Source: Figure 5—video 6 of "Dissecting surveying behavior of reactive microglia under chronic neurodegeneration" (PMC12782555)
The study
The authors film acute cerebral cortical slices from prion-infected and non-infected adult mice to examine how microglia move and interact with neurons during chronic neurodegeneration.

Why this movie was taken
It is one of the descriptive recordings of myeloid cells and neurons in infected tissue. The slice is from a Cx3cr1/EGFP mouse at the advanced stage of infection with the SSLOW prion strain. EGFP (green) marks all myeloid cells, resident or infiltrating; Hoechst (blue) stains nuclei, described by the authors as neuronal. Neuronal cell bodies are not labelled. Single panel: a 3D surface reconstruction from z-stacks (about 10 planes, 2 µm apart, 10x objective), one time point every 5 min over 3 h. Dashed boxes 1 and 2 mark two cells of interest; red arrows point to blue objects. No clock or scale bar is visible. The file appears to be a screen recording: a player bar appears in the last frame, whose image matches the first, so playback may have restarted.

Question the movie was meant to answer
How do the boxed green cells and the nearby blue nuclei relate in space, and does this change over time?

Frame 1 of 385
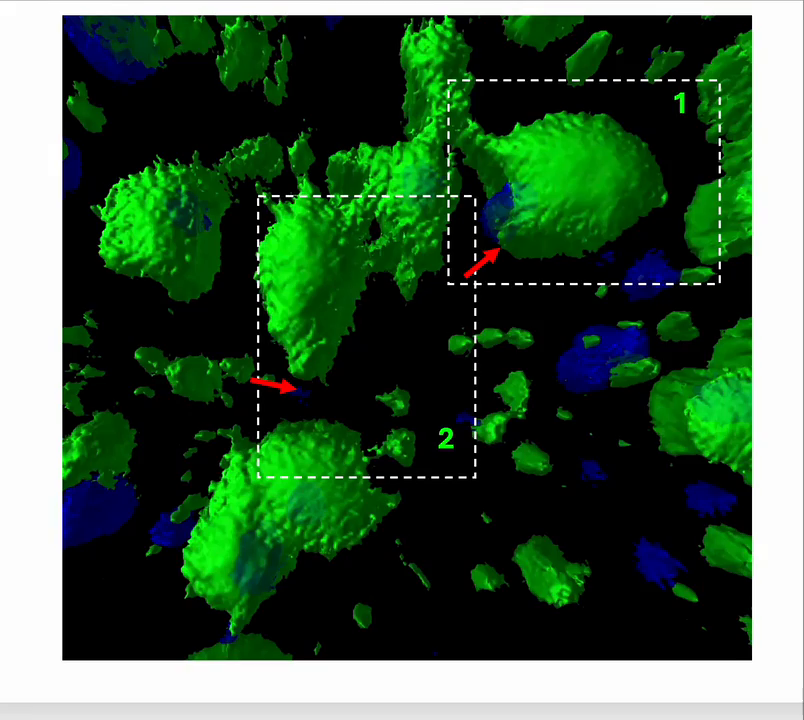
In this slice of prion-infected cortex, myeloid cells, mostly microglia but possibly also infiltrating cells, share the tissue with neurons whose bodies and membranes are unlabelled. In healthy cortex, microglia keep small, nearly stationary bodies and survey with fine, motile branches, sensing neuronal signals such as ATP through receptors like P2Y12. In chronic prion disease they become reactive: bodies enlarge, branches thicken and retract, and many wrap partly around neurons, although full engulfment is rare in fixed tissue (PMC11601909). The recording asks whether such cells keep, gain or lose their association with nearby nuclei over time.

At the start, the EGFP-positive cells already look reactive, with bulky bodies and short, stout extensions. The cell in box 1 overlaps a Hoechst-stained nucleus at its flank, leaving part exposed, so it may be partly enclosing a neuron; a thin bridge joins its top to an upright process alongside. The cell in box 2 tapers toward a small Hoechst object just beyond its tip. On the far side lies another EGFP mass with two lobes, one dome-shaped and one spindle-shaped, each overlying Hoechst signal, so it may be two cells. A single frame cannot show whether cell 2 is approaching. Isolated EGFP pieces are probably process segments disconnected by surface thresholding.

Hoechst alone does not identify neurons, and nuclei seen within EGFP surfaces may be the myeloid cells' own. Overlap here therefore cannot establish engulfment.

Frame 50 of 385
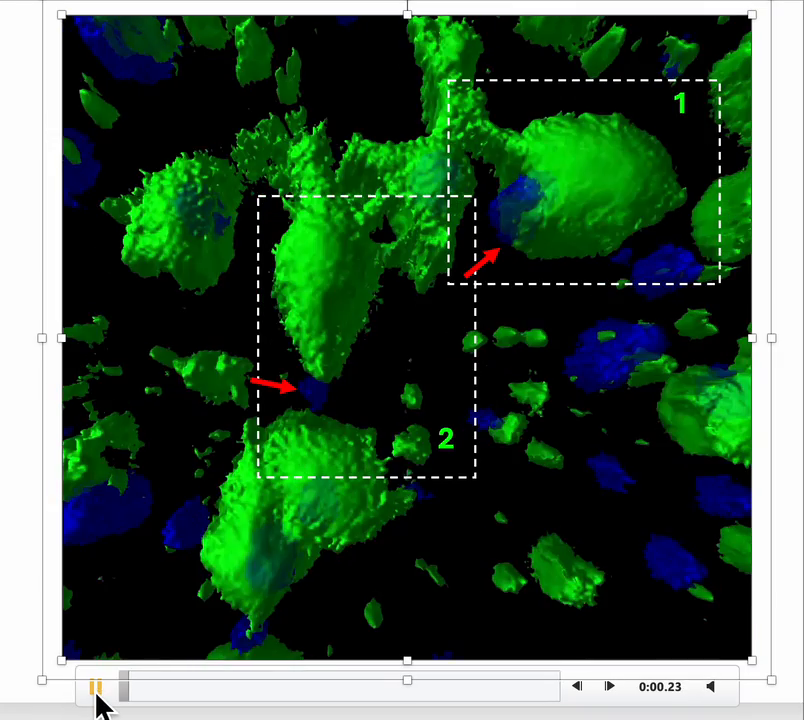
The reactive myeloid cells keep their bulky bodies and their neighbours while remodelling their outlines. The recording sits paused until just before this frame, so the change spans only the first step or few of the time series. The cell in box 2 becomes slimmer, and its rear now joins EGFP-positive pieces that had looked separate, which supports reading those as parts of processes. Cytoskeletal remodelling could do this, but so could slightly brighter EGFP crossing the surface threshold.

Cells and nuclei across the tissue shift together in the same direction, which points to slice or stage drift rather than migration. Hoechst-stained nuclei also enlarge almost everywhere, probably through better dye detection or a small focus change. The nucleus beside cell 1 therefore appears more exposed, and the one at cell 2's tip now nearly spans the gap to the next myeloid cell, but neither shows release or capture. Both associations persist.

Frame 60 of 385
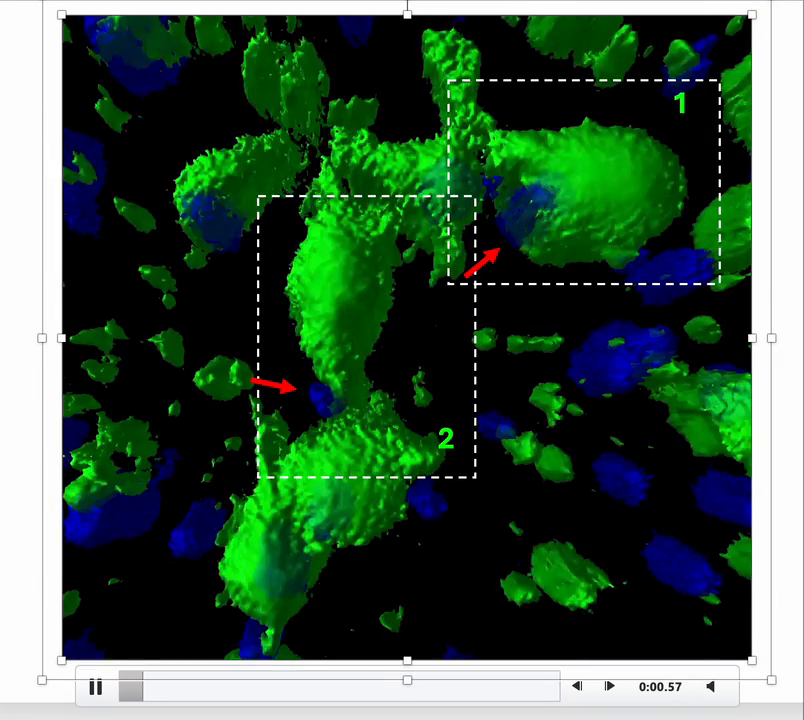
The reactive myeloid cells are now extending and withdrawing broad parts of their bodies around nuclei that hardly move. The clearest case is cell 2: its tip lengthens past the Hoechst object, while the edge of the next myeloid cell rises toward it, until their EGFP surfaces meet or overlap. The object shifts only about as far as other nuclei, so the tip's advance exceeds the tissue drift. It now lies against the side of the tip rather than beyond it, which suggests closer contact but not engulfment. Actin-driven protrusion is the probable cause, though part of the bridge may be dim EGFP crossing the threshold.

Cell 1 broadens above its adjacent nucleus, which stays partly exposed. Beside cell 2, another myeloid cell goes from rounded to arched, and its EGFP surface draws back from a nucleus now more exposed. That could be a loosening association with a neighbour's nucleus, or the cell's own nucleus where its cytoplasm is poorly rendered.

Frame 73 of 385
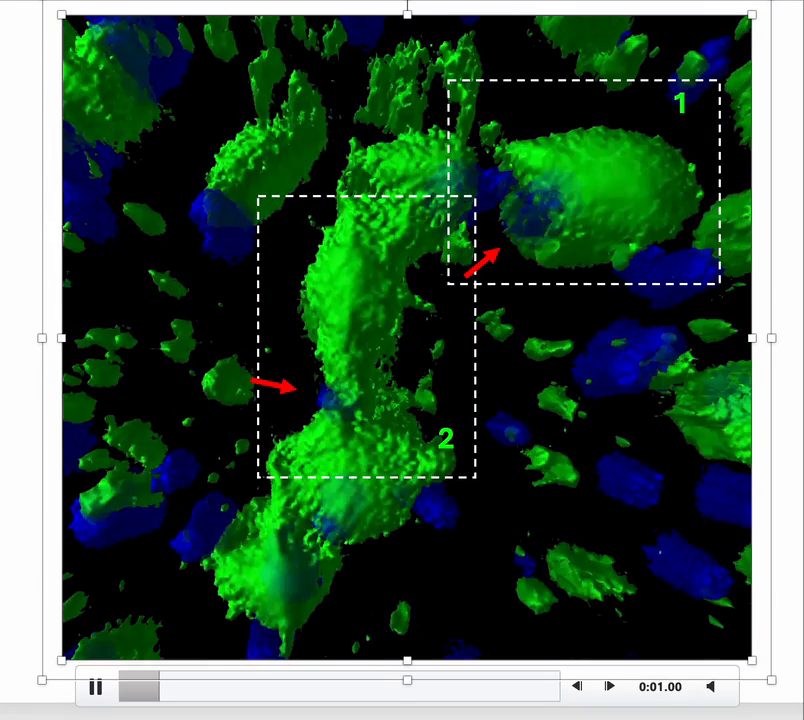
The myeloid cells keep reshaping around nuclei that mostly just drift with the tissue, and their contacts change in opposite directions. Cell 2 lengthens into a curved column, its rear now broadly continuous with the nucleus-bearing EGFP arm beside it and its tip still joined to the dome-shaped lobe beyond. The Hoechst object remains at that junction, and its uncovered share falls from about two thirds to under one third of its visible outline. This fits tightening contact through actin-driven spreading, but cells touching in a thresholded surface may look fused, and uptake is not shown.

The arched cell does the reverse: its EGFP edge withdraws well beyond the drift, leaving the nucleus at its end more exposed. Because soluble EGFP normally fills a cell's own nucleus, this slightly favours a neighbour's nucleus being released, though dim signal could mimic it.

Cell 1 keeps its flank nucleus but loses the bridge that had joined its top to the upright process: the process thins and the bridge parts. Another nucleus appears in the gap between them, but it fills space that was empty a few steps earlier, so rising Hoechst detection, rather than uncovering by EGFP, explains most of its appearance.

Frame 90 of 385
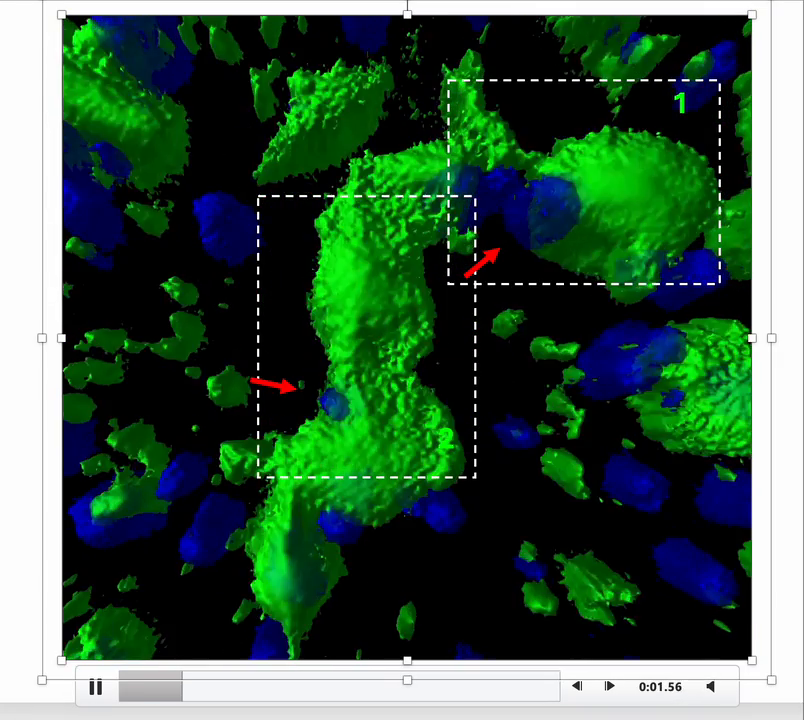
The reactive myeloid cells are loosening some nuclear contacts while renewing others, within about five steps of the time series. The arched cell completes its withdrawal: it becomes a spindle and pulls clear of the nucleus at its end, which stays behind with only the general drift. That strengthens the view that the nucleus belongs to a neighbour, though contact through processes too thin or dim to render could persist.

Cell 1 retracts its edge from the flank nucleus, now about half exposed, so this association is partial rather than stable enclosure. The process alongside broadens and re-forms the bridge to cell 1 above the gap nucleus. Cell 2 thickens along its shaft and merges further with the dome beyond, but its cover over the Hoechst object barely advances: roughly two thirds is overlapped, as before, while the object's visible outline grows. Partial wrapping is plausible, but overlap in projection cannot show uptake. Farther along, the dome's edge draws in, uncovering another nucleus that had shown through its surface. That nucleus stays put, so it too probably belongs to a neighbour. Local actin-driven protrusion and actomyosin retraction probably underlie these opposite changes, since nearby nuclei barely move.

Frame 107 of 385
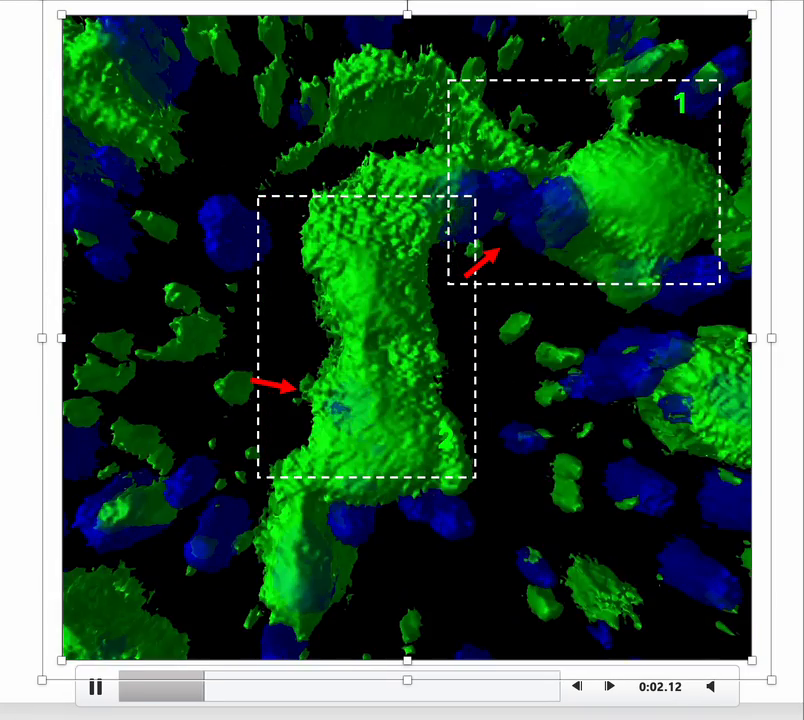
The reactive myeloid cells keep moving their cytoplasm around nuclei that only drift, and cell 2 gives the strongest sign yet of enclosure. Its narrow waist fills out, and its EGFP margin advances past the outer side of the Hoechst object, against the tissue drift, until only about 3% of the object's outline is uncovered. Seen through the EGFP surface, the object is now as large as a typical nucleus here, so what looked like a small body was the detected or exposed part of something bigger. This fits protrusive, probably actin-driven wrapping. However, the nucleus could still lie above or below the cell, and nothing shows internalization or digestion.

The cell that had become a spindle does not return to the nucleus it left. Its bulk arches again farther away, reaching the upright process beside cell 1 and leaving a thin tail and another nucleus more exposed behind it. That looks like body displacement rather than mere rounding.

Cell 1's flank nucleus stays about half exposed. The bridge above the gap nucleus parts narrowly and then rejoins, so it hovers near the limit of what is rendered. A thin stalk now links cell 1's top to a separate EGFP piece, perhaps a new process or a dim one crossing the threshold.

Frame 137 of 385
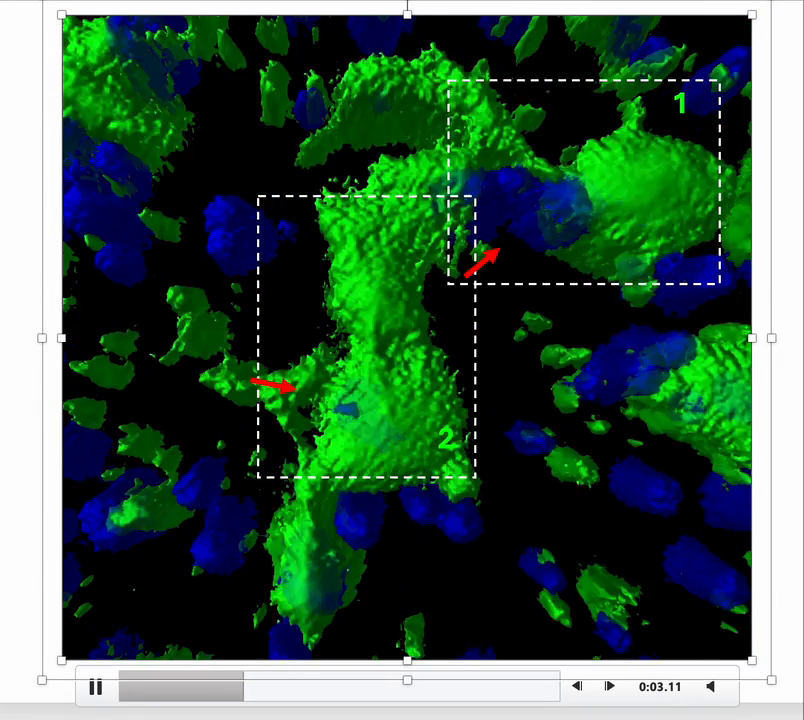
Cell 2 keeps its hold on the Hoechst object while redistributing cytoplasm, and a new side process appears beside it. Its waist first narrows and its margin pulls back, uncovering somewhat more of the object; then EGFP spreads around it again, leaving only a small exposed patch of a few per cent. The object itself merely drifts with neighbouring nuclei. The enclosure suggested earlier is thus a fluctuating contact rather than a steady advance, and still not evidence of uptake. The Hoechst signal under the EGFP also lengthens away from the exposed patch, deeper into the dome, suggesting a second nucleus lying entirely within the surface, possibly the myeloid cell's own.

A branched EGFP extension then appears beside that contact and connects with previously isolated pieces, its links changing from one step to the next. This supports reading those pieces as parts of processes. New actin-driven branching is likely, though a dim existing branch could be crossing the surface threshold or entering focus.

Cell 1's edge retreats slightly, leaving more of its flank nucleus exposed, but the contact and the thinner bridge above the gap nucleus persist. The arched cell's trailing tail shortens, consistent with retraction.

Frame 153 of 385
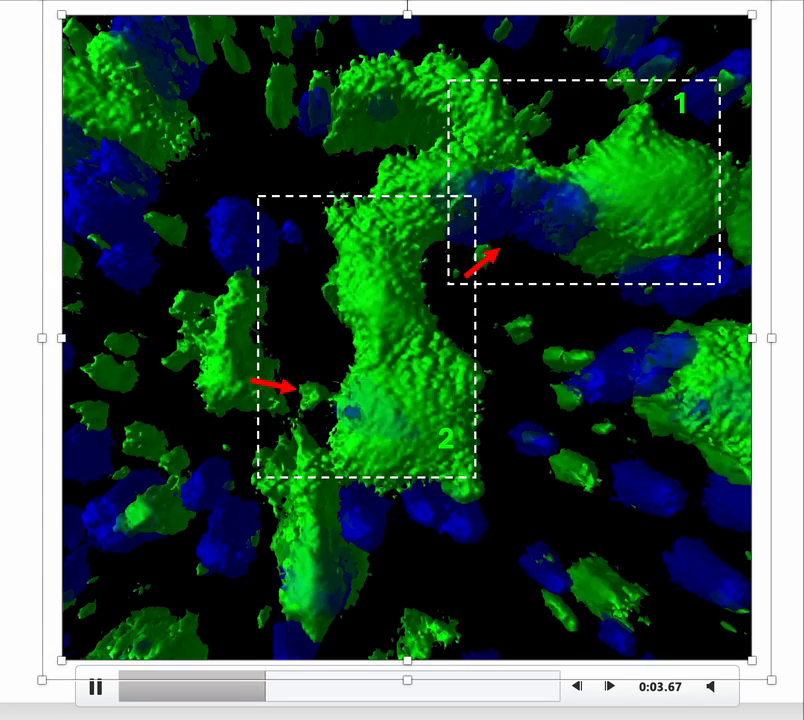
The myeloid processes beside cell 2 are reorganising, and the side extension described earlier proves transient. Its link to cell 2 breaks almost at once. The remaining pieces reach back toward cell 2, gather into a branched mass, then consolidate into a thicker upright body that stands clear of it and extends toward a neighbouring nucleus. This could be a separate microglial cell or process contacting cell 2 only briefly, with cytoplasm flowing along a changing actin scaffold, or a cell moving into focus.

The spindle-shaped lobe beyond cell 2 also draws away along part of the shared border and forms a pointed end, so it is probably a distinct cell. The dome that cell 2's tip first met does not part: it remains broadly continuous with cell 2, and the surface cannot say whether these are one cell or two pressed together. Together they keep the Hoechst object overlapped except for a small patch near the retreating margin; partial enclosure persists, without evidence of uptake.

Cell 1 keeps its exposed flank nucleus while the stalk on its top broadens into a peak, favouring genuine protrusion. The arched cell's trailing end shortens further.

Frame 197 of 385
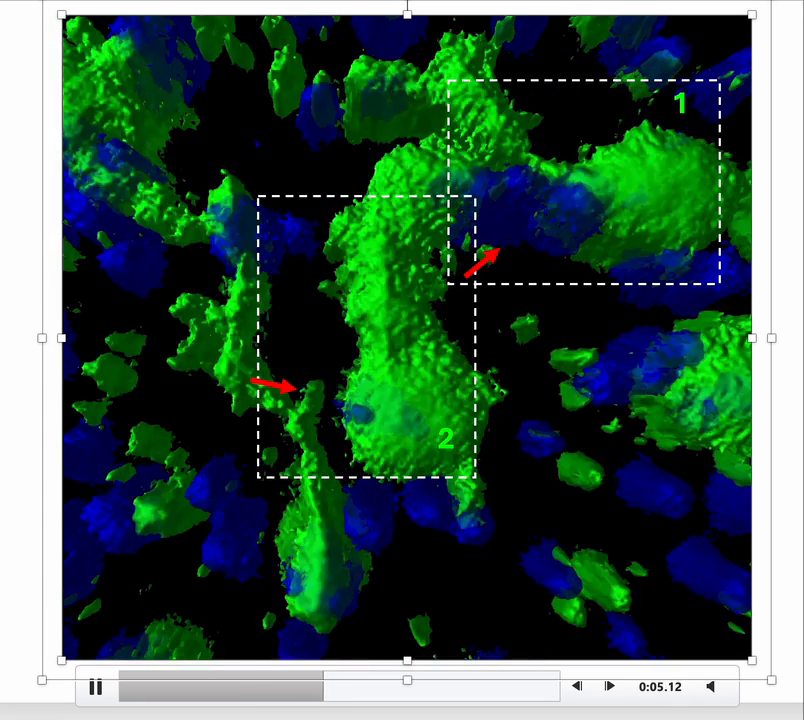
The reactive myeloid cells are probing by repeatedly extending and withdrawing processes, and a nucleus beside cell 2 gains contacts from two directions. The upright process reaches that nucleus and thins as it lengthens, as if redistributing cytoplasm. A second process, apparently from another myeloid cell, then arrives from the opposite side, spreads across the nucleus and thickens. Both could be attracted to the same neuron, but the nucleus's identity and any attractant are unknown.

The spindle-shaped neighbour briefly rejoins the mass formed by cell 2 and the dome, then separates and at once sends a thin extension toward the upright process. It withdraws this extension, then reaches out again. Its repeated parting supports its being a distinct cell, but says nothing about cell 2 and the dome, which stay continuous. Their margin withdraws unevenly from the Hoechst object, leaving a larger patch exposed; the contact loosens rather than progressing to uptake.

Cell 1's peak flattens and partly re-forms, so that protrusion was transient. Its flank nucleus stays exposed, the bridge above the gap nucleus thins, and the arched cell contracts late. Actin turnover probably underlies these reversals.

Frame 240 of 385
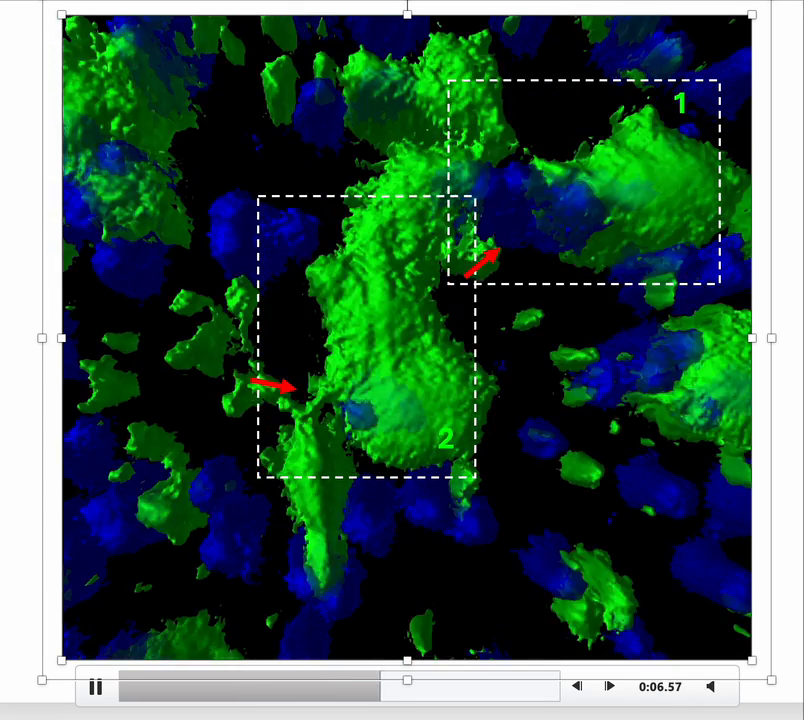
The reactive myeloid cells give up some contacts while renewing others, as expected of cycles of protrusion and retraction rather than lasting attachment. The nucleus touched from two sides loses both partners. The arriving process repeatedly withdraws and touches again before rounding back, and the upright process breaks into beads, briefly re-forms, then retreats, while the nucleus stays in place.

The spindle-shaped neighbour first joins its extension to the upright process and branches near the Hoechst object at cell 2. Thin strands then bridge it to cell 2, and its body gathers toward the junction, uncovering Hoechst-stained nuclei at its far end. Simultaneous growth and loss argue against a uniform EGFP change; local actin assembly and actomyosin contraction are likelier. Cell 2 widens at its waist, but the object's exposed patch only fluctuates, still without evidence of uptake.

Cell 1 keeps its flank nucleus and regrows a peak. Its bridge above the gap nucleus breaks, and a neighbouring cell briefly reaches toward it from below, then retracts.

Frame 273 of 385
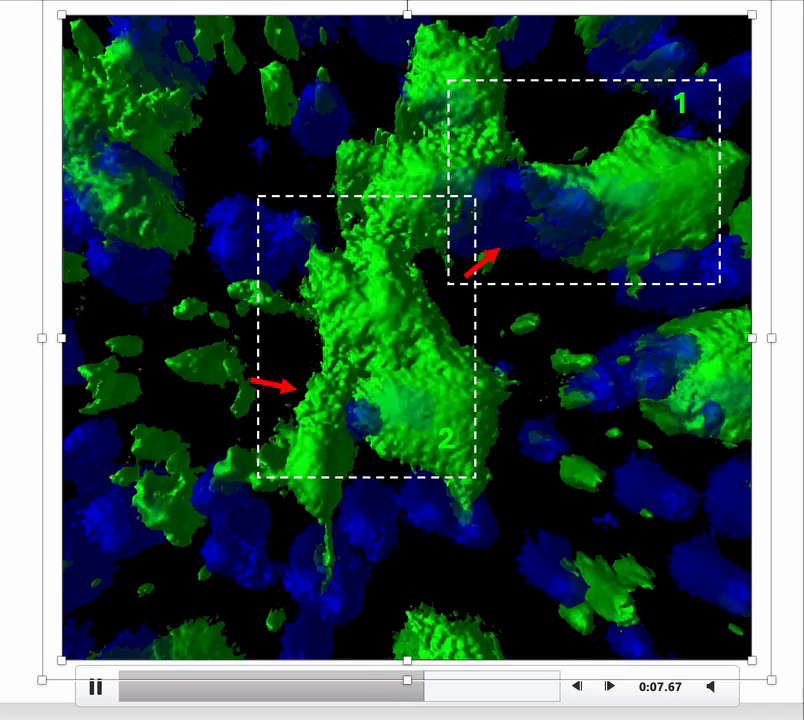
The reactive myeloid cells renew contacts they had just lost, within a few steps of the time series. The spindle-shaped neighbour broadens its strand to cell 2 into a thick junction, then draws in its far end to a thin tail, uncovering more of the nuclei there. Protrusion at one end with retraction at the other suggests actin assembly coupled to actomyosin contraction, with cytoplasm probably shifting toward the contact. The Hoechst object now lies in the cleft between this neighbour and the dome, its exposed patch fluctuating without a sustained change, so there is still no sign of uptake.

Cell 2 narrows at its upper shaft while pushing a pointed protrusion toward a neighbouring nucleus. The point reaches the nucleus's edge, then blunts, which fits brief probing. The cell below cell 1 extends up to cell 1's lower edge as a short column and pulls back within a few steps, another transient contact. Cell 1's flank nucleus stays exposed, and the bridge above the gap nucleus re-forms, thickens and thins again, although a thin bridge may simply be crossing the surface threshold.

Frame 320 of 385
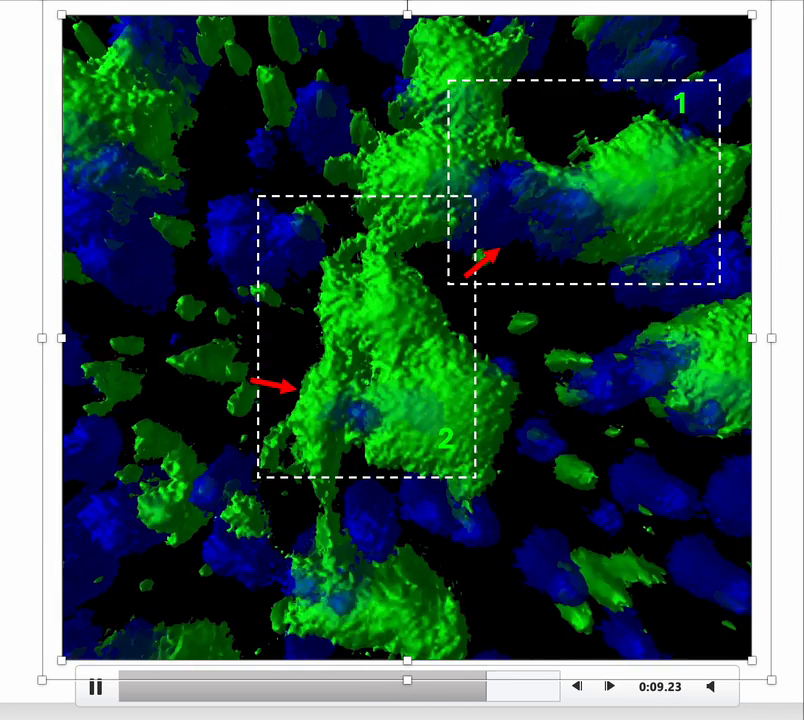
A third myeloid cell is joining the contacts below cell 2, covering two adjoining Hoechst bodies that the spindle-shaped neighbour had largely uncovered. This newcomer first sends a lacy EGFP extension across them, while the neighbour's thin tail breaks. The tail re-forms, breaks and re-forms again, thickening, and the newcomer fills out into a broad arch meeting it over the nuclei, which stay nearly in place. Actin-driven spreading with cytoplasm flowing in behind is likely, though the lacy start suggests dim EGFP crossing the threshold. Shared attraction to one neuron is possible, but the movie identifies neither the nuclei nor a signal.

Cell 2's upper shaft briefly broadens, then narrows to thin, partly split strands, so that link is weakening. A side protrusion reaches toward the neighbouring nucleus and withdraws. The Hoechst object at cell 2 stays partly exposed in the cleft, without evidence of uptake. Cell 1 keeps its flank nucleus and flattens its peak, and the bridge above the gap nucleus breaks and re-forms more than once, ending nearly restored.

